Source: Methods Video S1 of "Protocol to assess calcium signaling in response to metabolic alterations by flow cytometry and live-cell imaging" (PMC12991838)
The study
The authors describe how to keep cells in medium with physiological nutrient levels, load them with a calcium-sensitive dye, add metabolites or other stimuli, and follow cytosolic calcium by flow cytometry or microscopy.

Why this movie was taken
It is the example of the live-cell imaging part. Mouse bone marrow-derived macrophages on a glass-bottom plate are loaded with Cal-520 AM, a dye that localizes to the cytosol and fluoresces more when calcium rises. Single panel, epifluorescence, shown in the Fire lookup table (dark blue/purple = low, through red and orange to yellow/white = high). Glucose (22 mM final) is added during the recording; the label "+ Glucose" is absent from the first frame and present in the last. One image per second, played at 5 frames per second, 44 frames. The legend gives addition after 5 seconds; whether this is real or playback time is unclear. No clock is printed. Scale bar 100 µm.

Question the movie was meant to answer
Does the cytosolic calcium signal in these macrophages change after glucose is added, and if so in which cells, when and for how long?

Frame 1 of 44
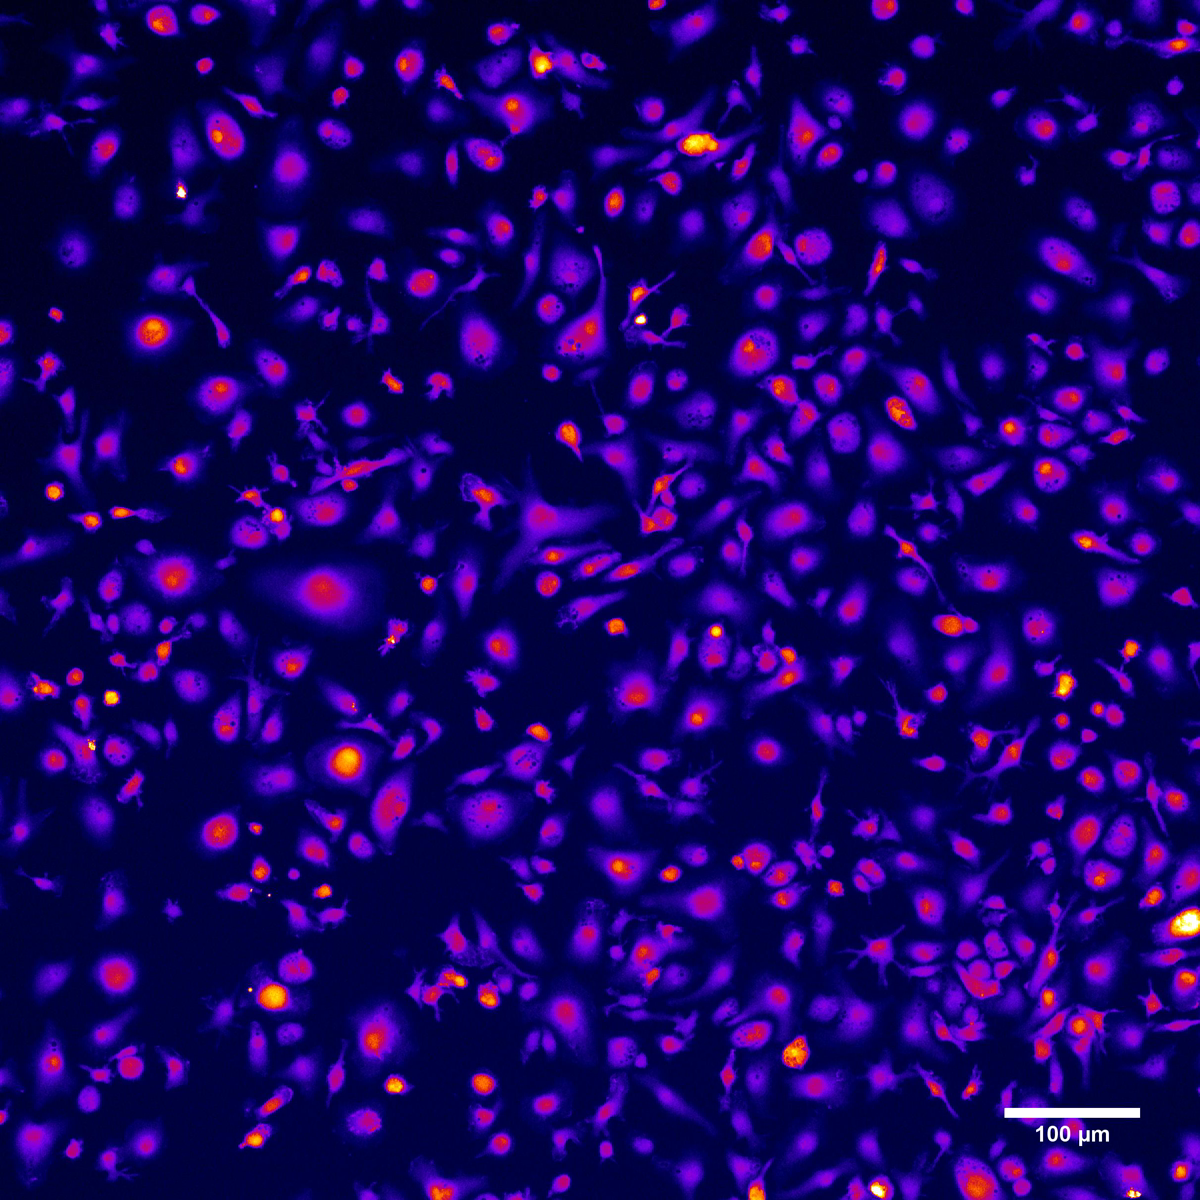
These macrophages, differentiated from mouse bone marrow, are at rest before glucose arrives, and most hold low to moderate Cal-520 signal. Macrophages normally keep cytosolic calcium near 100 nM by pumping it out across the plasma membrane and into the endoplasmic reticulum. Opening IP3 receptors on that store, or channels in the plasma membrane, can raise it several-fold within seconds, and the pumps then restore it. The experiment asks whether a jump to 22 mM glucose disturbs this balance. In earlier work, glucose released store calcium in these cells through the sweet-taste receptor Tas1R3, phospholipase C and IP3 receptors. A non-metabolizable analogue did the same and mannitol did not (PMC12616019), so the sugar need not be metabolized. The fluid disturbance of an addition could also move calcium.

The population is mixed: rounded, broadly spread, spindle-shaped and branched cells lie side by side, as is usual for adherent macrophages. Many show small dye-free holes, probably vacuoles, endosomes or lipid droplets that exclude a cytosolic dye. Signal peaks over the thick cell centre and fades into the thin margins, which in epifluorescence largely reflects cell depth. A scattered minority is much brighter. Some may be spontaneously active, but Cal-520 is read at one wavelength, so heavier loading, rounding or dying cells with failed calcium control would look alike. Each cell's own baseline is therefore the reference for any response.

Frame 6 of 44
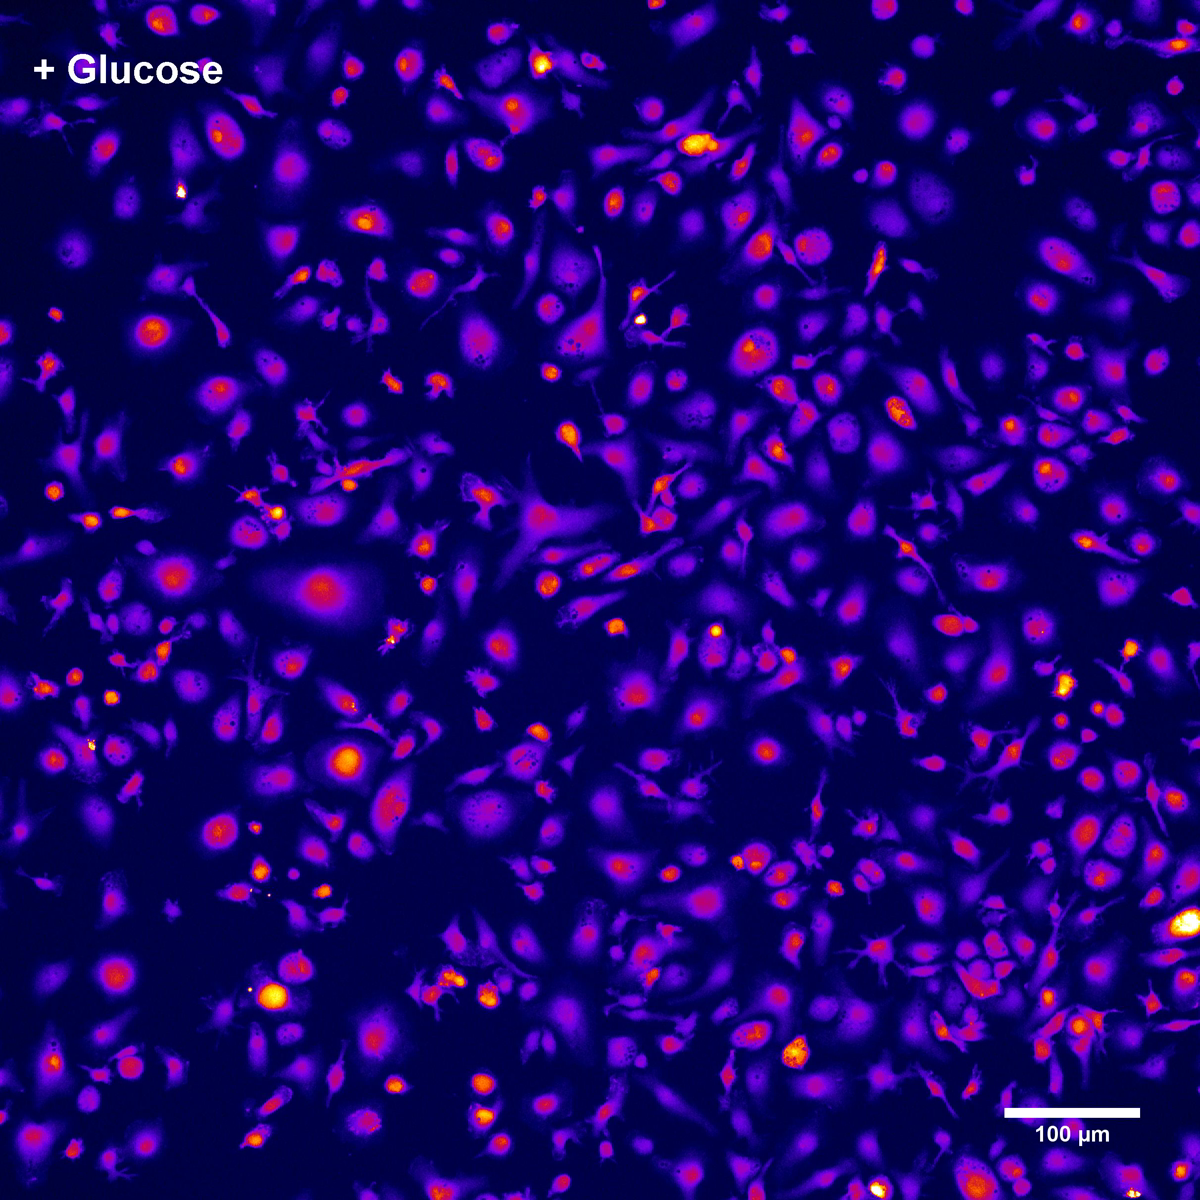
A few macrophages raise cytosolic calcium around the addition, but there is no population-wide response yet. The label appears at frame 5, so the legend's 5 seconds is real recording time. At least two cells are rising before the label: an initially dim, rounded-oval cell and a spiky one both gain signal from frame 2 onward and climb strongly by frame 6. Another small cell brightens mainly between frames 5 and 6. By then about one cell in twenty-five stands more than 20% above its own baseline. Rises this fast in unmoving cells fit calcium release from the endoplasmic reticulum or entry through membrane channels, though Cal-520 cannot tell which.

Other cells dim over the same interval, including one in the central elongated cluster, probably as pumps clear earlier transients. This supports the earlier suggestion that some bright cells were spontaneously active. With the first rises preceding the label and most neighbours near baseline, these early events cannot all be credited to glucose. A faint, even glow fills the cell-free gaps at frame 6 and may mark the moment the fluid goes in; it is too uniform to explain such cell-specific changes.

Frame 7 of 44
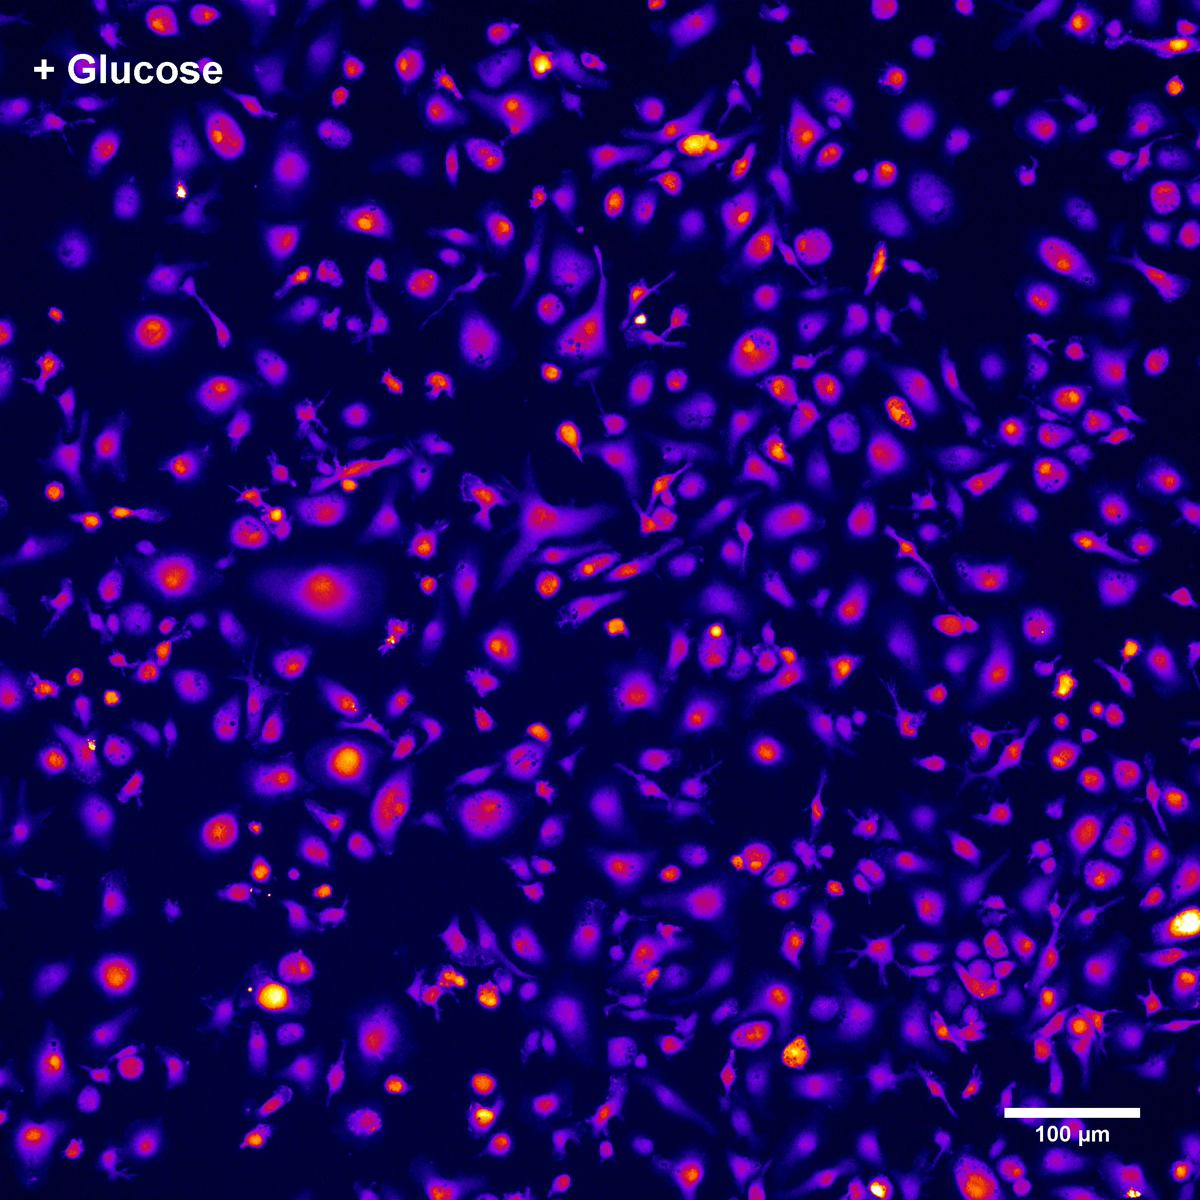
Calcium now rises in many more macrophages at once, scattered over the whole field rather than in one crowded region. About one cell in six is now more than 20% above its own baseline, four times as many as a second earlier. A large, rounded, vacuole-bearing cell left of the lower centre goes from near baseline to about 60% above it within this second, while several of its neighbours barely change. The rises are mostly modest and uneven. The gaps between cells darken as the brief glow disappears, so the cells' gain is not a lift in illumination.

This is the first broad response, about two seconds after the label. Such speed fits opening of store or plasma-membrane calcium channels. The Tas1R3 route described for these cells would act from outside, without waiting for glucose metabolism (PMC12616019), so it is a good candidate. Fluid shear, or ATP released by disturbed cells and acting on macrophage purinergic receptors, could be equally fast. Without a vehicle addition in this movie, glucose cannot be singled out.

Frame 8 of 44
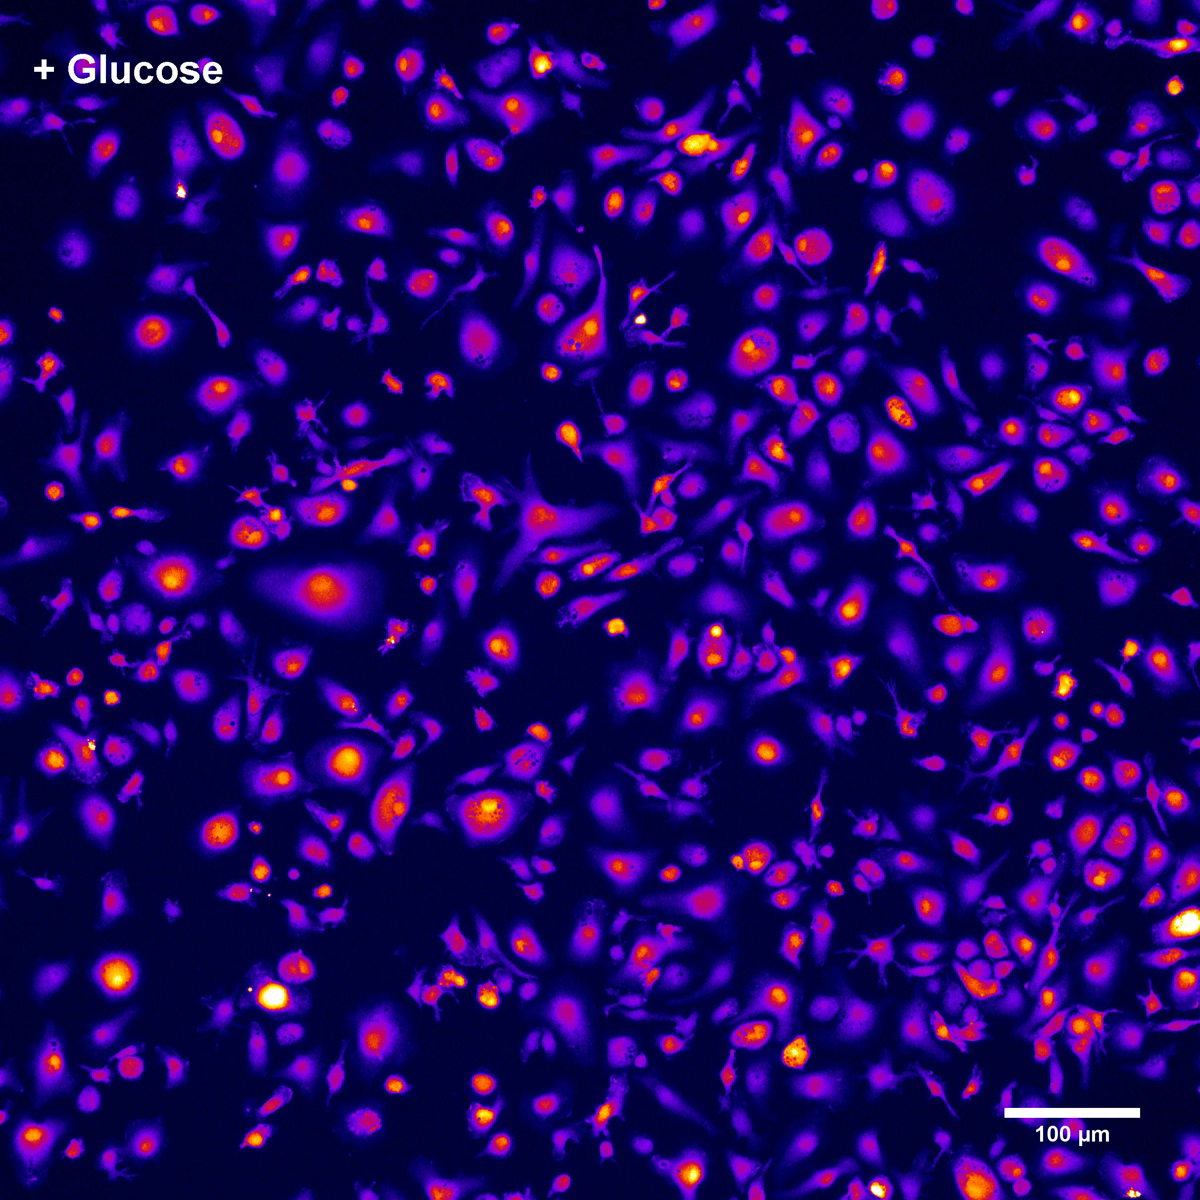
The calcium rise strengthens and recruits more macrophages across the field, about three seconds after the label: a third of them are now more than 20% above their own baseline. The vacuole-bearing cell keeps climbing, to about two and a half times baseline, so its rise spans two seconds and is not one-frame flicker. Several rounded or broadly spread cells around it also brighten, as does a large, previously dim cell near the upper right. Many small spiky or branched neighbours change little, and a few cells elsewhere dim slightly. Such uneven timing suggests that each cell crosses its own threshold for calcium release or entry, rather than a uniform optical shift.

In several responders, a compact, off-centre region is brightest. It may be the nucleus, which small dyes and calcium can enter through nuclear pores, or simply the thickest part of the cell. It was already the brighter part before the rise and gains only slightly more in proportion than its surroundings, so it gives little evidence for a separate nuclear signal. No ordered wave is evident between neighbours. The near-synchrony fits a shared stimulus reaching the whole field within a second or two, but glucose, flow and released ATP remain unseparated here.

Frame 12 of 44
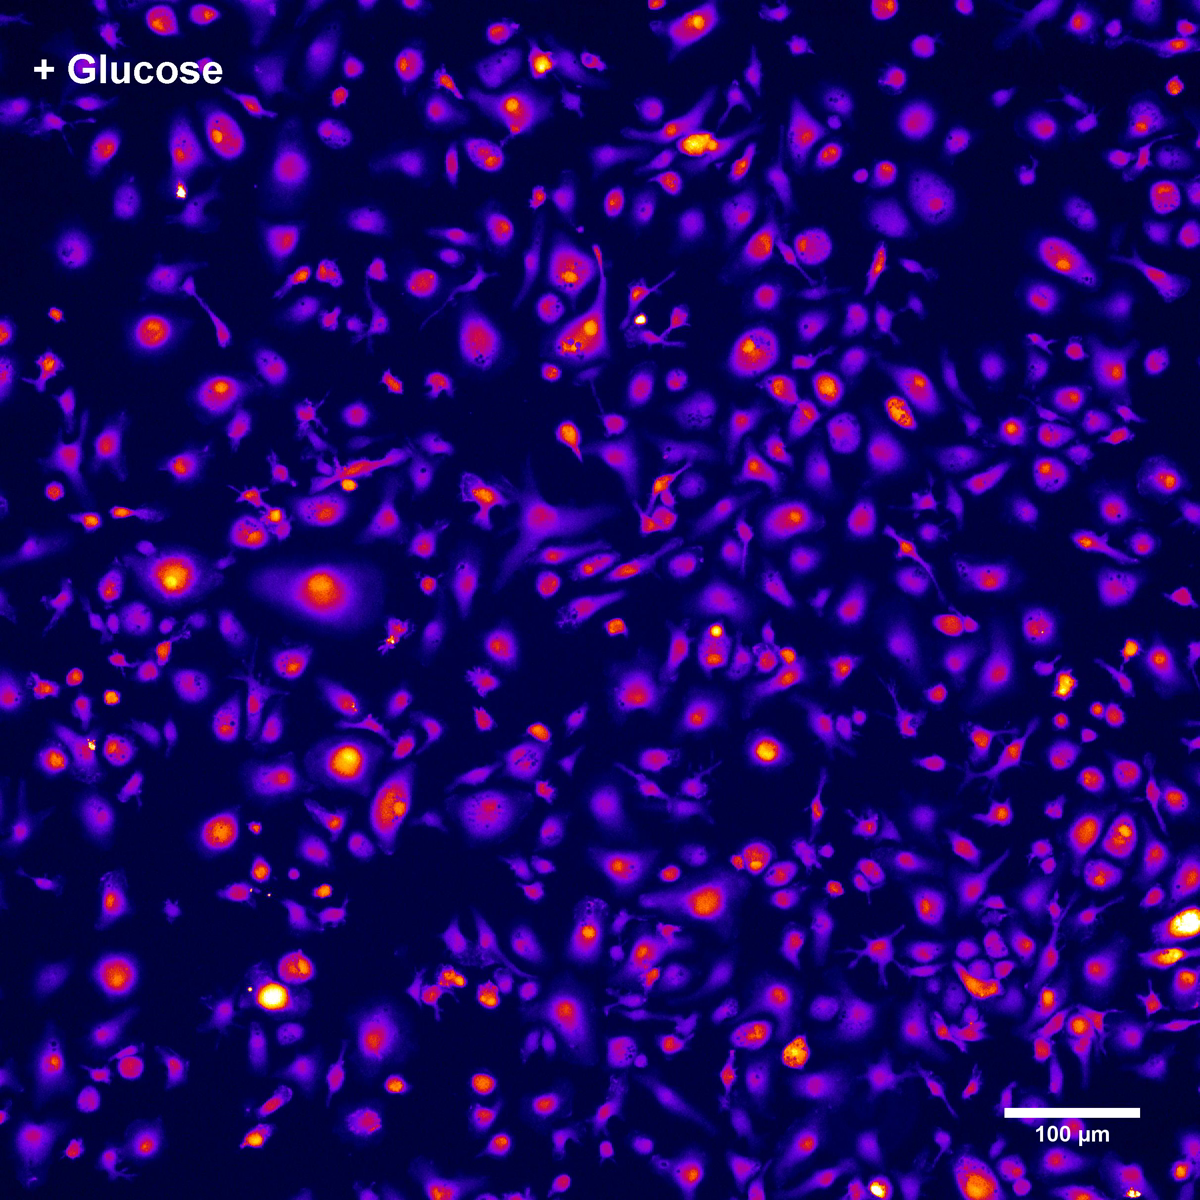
The shared calcium response peaks and starts to clear. At frame 9, four seconds after the label, about two cells in five are more than 20% above their own baseline; by frame 12 it is about one in five. Most responders reach their maximum within the same three seconds, frames 8 to 10, so this is one near-synchronous transient rather than unrelated pulses. The large vacuole-bearing cell peaks at frame 8 and is only about a quarter above baseline by frame 12. A spread cell in the lower centre peaks near frame 10 and is already declining.

A few cells run late: a broad, triangular cell in the lower centre still brightens steadily at frame 12. Opposite changes in unmoving neighbours rule out bleaching or focus drift as the main cause. The quick recovery also argues against dye simply being concentrated by lasting osmotic shrinkage. Brief IP3-receptor release, ended by calcium-dependent channel closure and pumping into the store and out of the cell, would fit but is not shown. Half or more of the cells take little part, so the stimulus, or the ability to answer it, differs between cells.

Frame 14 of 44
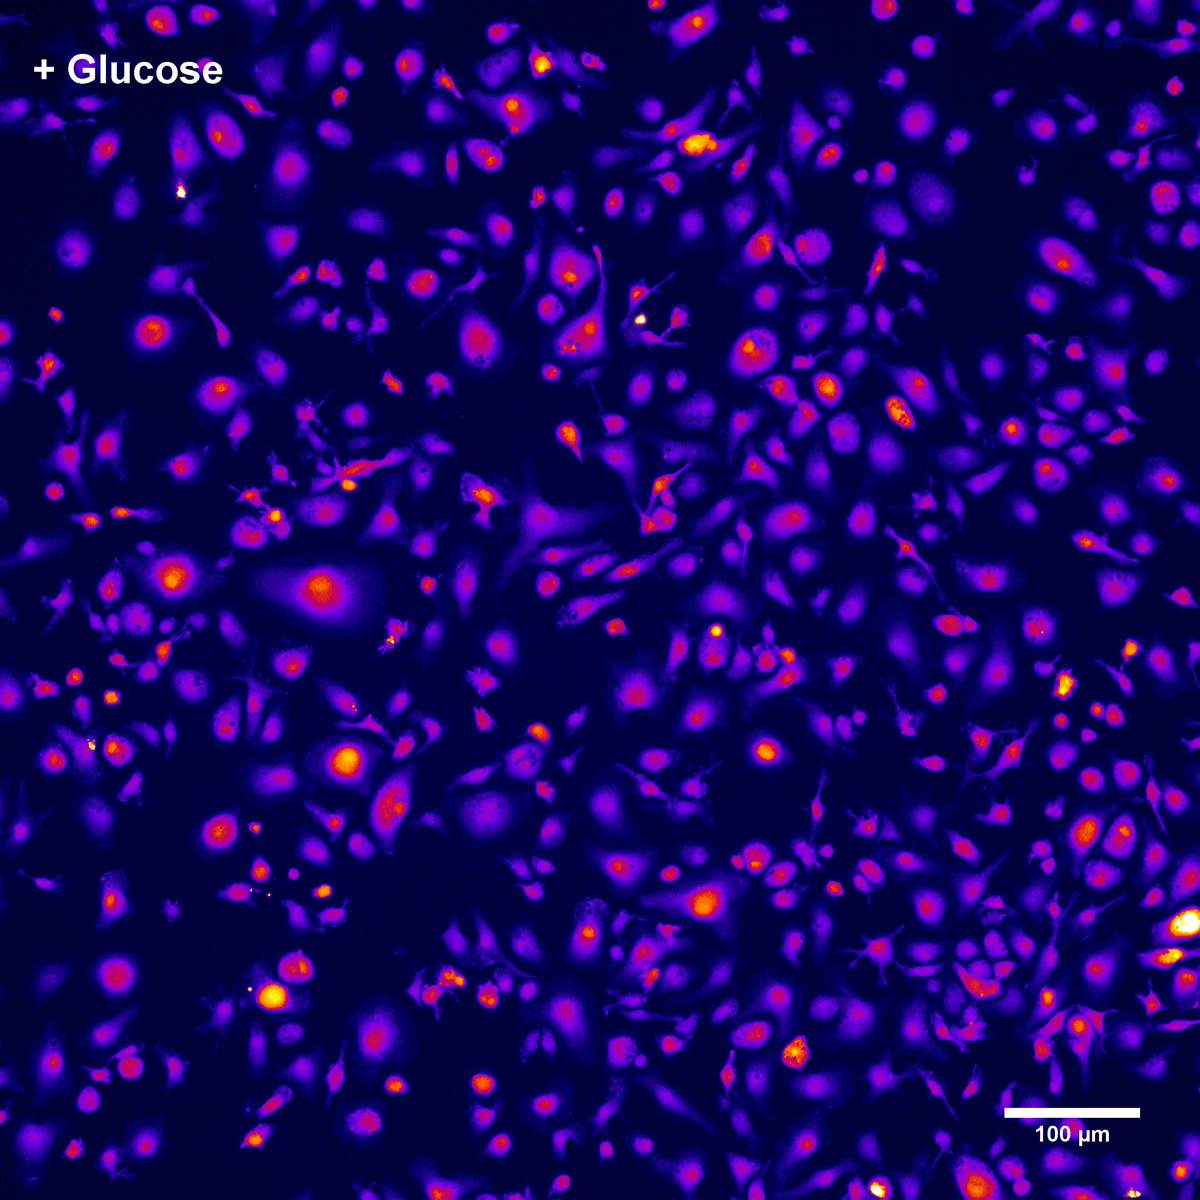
Calcium clearance now outweighs new release: over these two seconds, about nine seconds after the label, many macrophages fade and few brighten. Fewer than one in ten is still more than 20% above its own baseline, and the typical cell is back at its pre-addition level. An isolated round cell near the lower left loses much of its central signal, as do several cells around the large teardrop-shaped one, which dims more gently itself. The very bright round cell nearby also falls but stays far above its neighbours. Most cells keep their shape and place, so the likely cause is calcium being pumped back into the endoplasmic reticulum and out across the plasma membrane.

The broad triangular cell in the lower centre is an exception: it peaks only now, about four seconds after most others, and some very bright cells at the right edge hardly change. A uniform drop in illumination would not spare them, though slight focus drift could add to the weakest declines. The population thus rises and recovers within about seven seconds, as a brief shared trigger would produce. Its identity remains unresolved.

